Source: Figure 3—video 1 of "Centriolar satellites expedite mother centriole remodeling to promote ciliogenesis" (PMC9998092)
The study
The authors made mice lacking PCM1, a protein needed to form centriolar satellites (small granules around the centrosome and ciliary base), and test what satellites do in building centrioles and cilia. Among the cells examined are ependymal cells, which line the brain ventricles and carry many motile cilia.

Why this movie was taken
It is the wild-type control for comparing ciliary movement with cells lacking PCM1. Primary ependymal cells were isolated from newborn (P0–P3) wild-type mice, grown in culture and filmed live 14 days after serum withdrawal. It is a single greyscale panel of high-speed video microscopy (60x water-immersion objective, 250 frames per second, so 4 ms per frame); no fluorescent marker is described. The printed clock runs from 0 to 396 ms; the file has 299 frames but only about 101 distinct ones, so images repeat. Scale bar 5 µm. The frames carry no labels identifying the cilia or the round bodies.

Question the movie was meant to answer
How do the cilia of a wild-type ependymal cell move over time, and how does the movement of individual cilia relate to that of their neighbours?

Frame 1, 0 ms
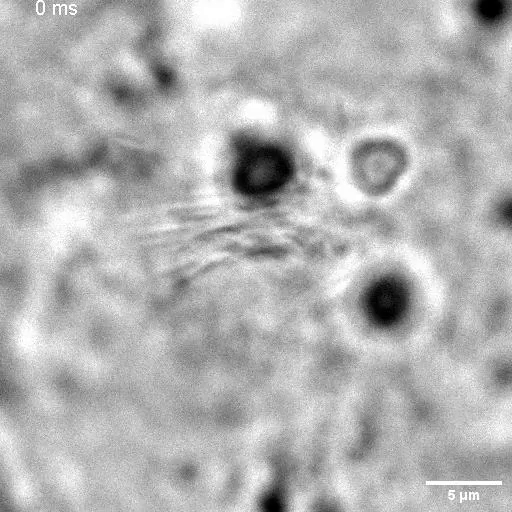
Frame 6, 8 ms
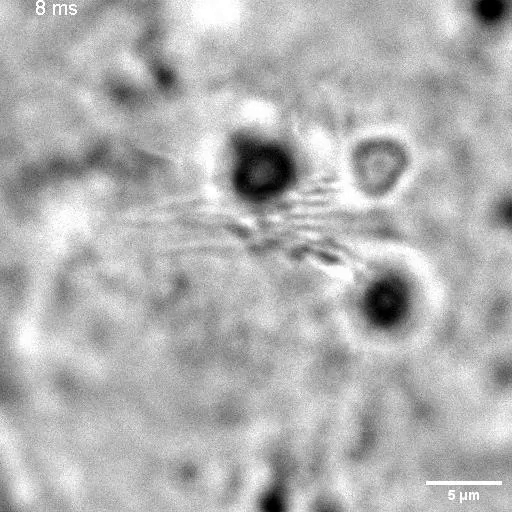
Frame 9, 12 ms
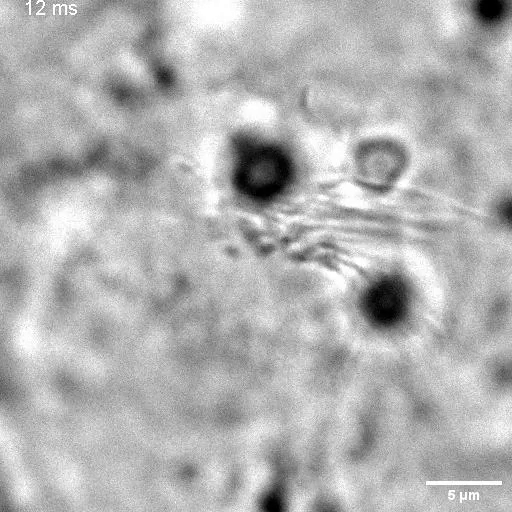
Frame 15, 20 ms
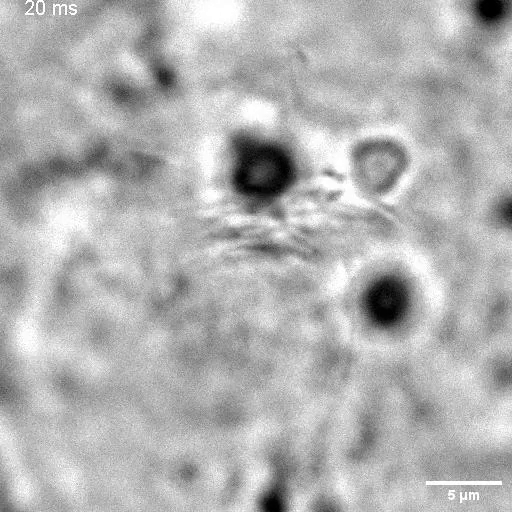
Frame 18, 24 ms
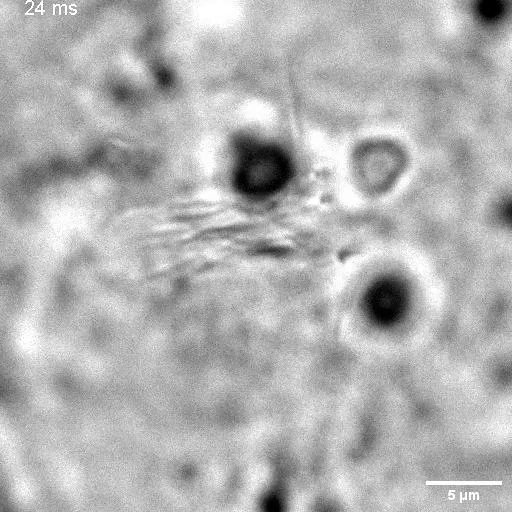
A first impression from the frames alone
An isolated cilium outside the tuft keeps the tuft's beat while the off-axis cilia do not. Seen: a short thin segment, not described in the notes, lies farthest toward the starting side when the tuft is home (0, 24, 96, 232, 280, 304, 348, 372, 396 ms). It lies about 4 µm nearer the upper dark body when the tuft is on the far side (12, 56, 80, 224, 268, 292, 336, 360, 384 ms), and is intermediate at crossings such as 8, 32 and 88 ms. It therefore appears to share the tuft's axis and its roughly 23 ms beat across a gap. The thin cilia beside the same dark body, at least as close to the tuft, run slower and across the axis. Inference: distance alone does not decide who joins the shared beat. Matching orientation, or belonging to the same cell, may matter more. It could also be the distal end of a tuft cilium whose shaft is hidden by the dark body.

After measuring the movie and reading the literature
The "isolated" cilium probably belongs to the tuft
On one cultured brain-lining cell, a thin cilium that seemed to beat in time with a tuft across a gap can be followed as a nearly unbroken line to the tuft's edge in most of the far-swing images, so it is most likely an outer member of that tuft, although its base is not visible.

The first reader saw a thin oblique segment left of the upper dark body, apparently several micrometres outside the main tuft, and proposed that it keeps the tuft's beat across a gap while closer cilia do not. The shared beat is real. The gap is probably not. What cannot be tested here comes first: the base is not visible, no cell borders are marked, and nothing in the movie tests why cilia share a beat. All of this concerns one cilium on one cell over 400 ms.

After repeated images were removed, the segment was tracked separately. It sweeps about 5.6 µm at 43.5 Hz, the tuft's own frequency. Tuft phase accounts for 88.5% of its position, against at most 19.8% in 1000 shuffles. All 17 outward excursions fall within one frame of a tuft excursion. A comparison that presupposes no frequency agrees, though only narrowly for the outermost part.

Two off-axis groups above the tuft do differ, peaking near 28 and 34 Hz in the whole record and close to that in both halves, with no 43.5 Hz peak. Those peaks are weak. Their motion converges on the tuft's right end, so they may belong to the same cell. A third oblique bundle, at lower right, carries the tuft's rhythm, which speaks against a simple rule that orientation decides who joins.

The key check is the shaft. When the tuft swings away, the segment appears as a line running to the tuft's upper-left edge. Scored in all 31 far-swing images, the line is at least 90% complete in 29 of 31 against one background and 23 of 31 against another, compared with 0 or 1 of 31 home images. A stricter window lowers this to 19 and 14 of 31, and the home control is not fully clean because subtraction leaves ghosts. The line is therefore strong but not perfect evidence, and it stops at the tuft edge.

The best reading, at about 85%, is an outer cilium of one splayed tuft whose shaft loses contrast at the home position. A separate base just outside the patch remains possible; the paper's stained cultured cells show scattered basal bodies.

The paper already calls this cell coordinated, and Figure 3J, made from this movie, displays the band and the off-axis streaks without comment. Similar frequency within a cell, with local patches, is known in zebrafish. What remains unreported is the slower beat of two off-axis groups, weakly measured. No second wild-type ependymal movie exists to repeat it.

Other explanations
(a) Separate cilium on the same cell, based just outside the tuft edge or under the dark body, and entrained by the tuft. For: base unseen; Figure 3-figure supplement 1C shows basal bodies scattered around the main patch in cultured wild-type multiciliated cells. Against: line to the tuft edge, timing equal to adjacent tips. About 9%.
(b) Cilium of a neighbouring cell synchronised through the fluid. For: apparent gap at home position. Against: the line; no cell borders are visible to support it. About 3%.
(c) Passive filament pushed by the tuft's flow. For: would share the frequency automatically. Against: 5.6 µm sweep with changing shape, like the tuft cilia. About 2%.
(d) Artefact of repeated images, subtraction ghosts or compression. Against: visible in raw frames and in spatial filtering without temporal subtraction; empty regions have no 43.5 Hz peak. About 1%.

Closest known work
Nearest: PMC9998092 (source, opened): same movie, coordination stated and mapped in Fig. 3J; it lacks per-cilium frequencies. PMC9940908 (opened in passages): in zebrafish nose, cilia of one cell beat at similar frequency and the epithelium holds local frequency patches without global synchrony. Same: local shared beat beside other frequencies. Differs: species, tissue, patch resolution. PMC9680496 (opened in passages, review): cilia of a cell share orientation; coupling attributed to fluid and cytoskeleton. Differs: no such single-cell record. PMC5996024 (opened in passages): actin around ependymal centrioles; its introduction cites linked centrioles and synchrony in Xenopus. PMC4113993 (listing only): fluid coupling between flagella, weaker with distance; relevant to rival (b). Left as new: only that two off-axis groups at the tuft's right end beat near 28 and 34 Hz beside a 43.5 Hz tuft, in one cell or two adjoining cells.

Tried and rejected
Band-pass phase locking between regions: 0.97-0.98 even for off-axis boxes, because components were chosen for 43.5 Hz; not used as evidence. The 0.988 locking in a check is also band-passed and therefore generous. Minimum-cost path continuity: path minimum no higher than the null mean, inconclusive. Six hand-picked frames: extended to all 31 far-swing images, which lowered the pass rate under the strict window. Far-phase background: creates mirror ghosts, rejected. The 28, 34 Hz peaks were checked in half-records and held, but are weak. The lower strand of off-axis motion has no stable frequency (43.5, 36.5, 29.0 Hz in whole and halves), so it was not classed as in or out of step.

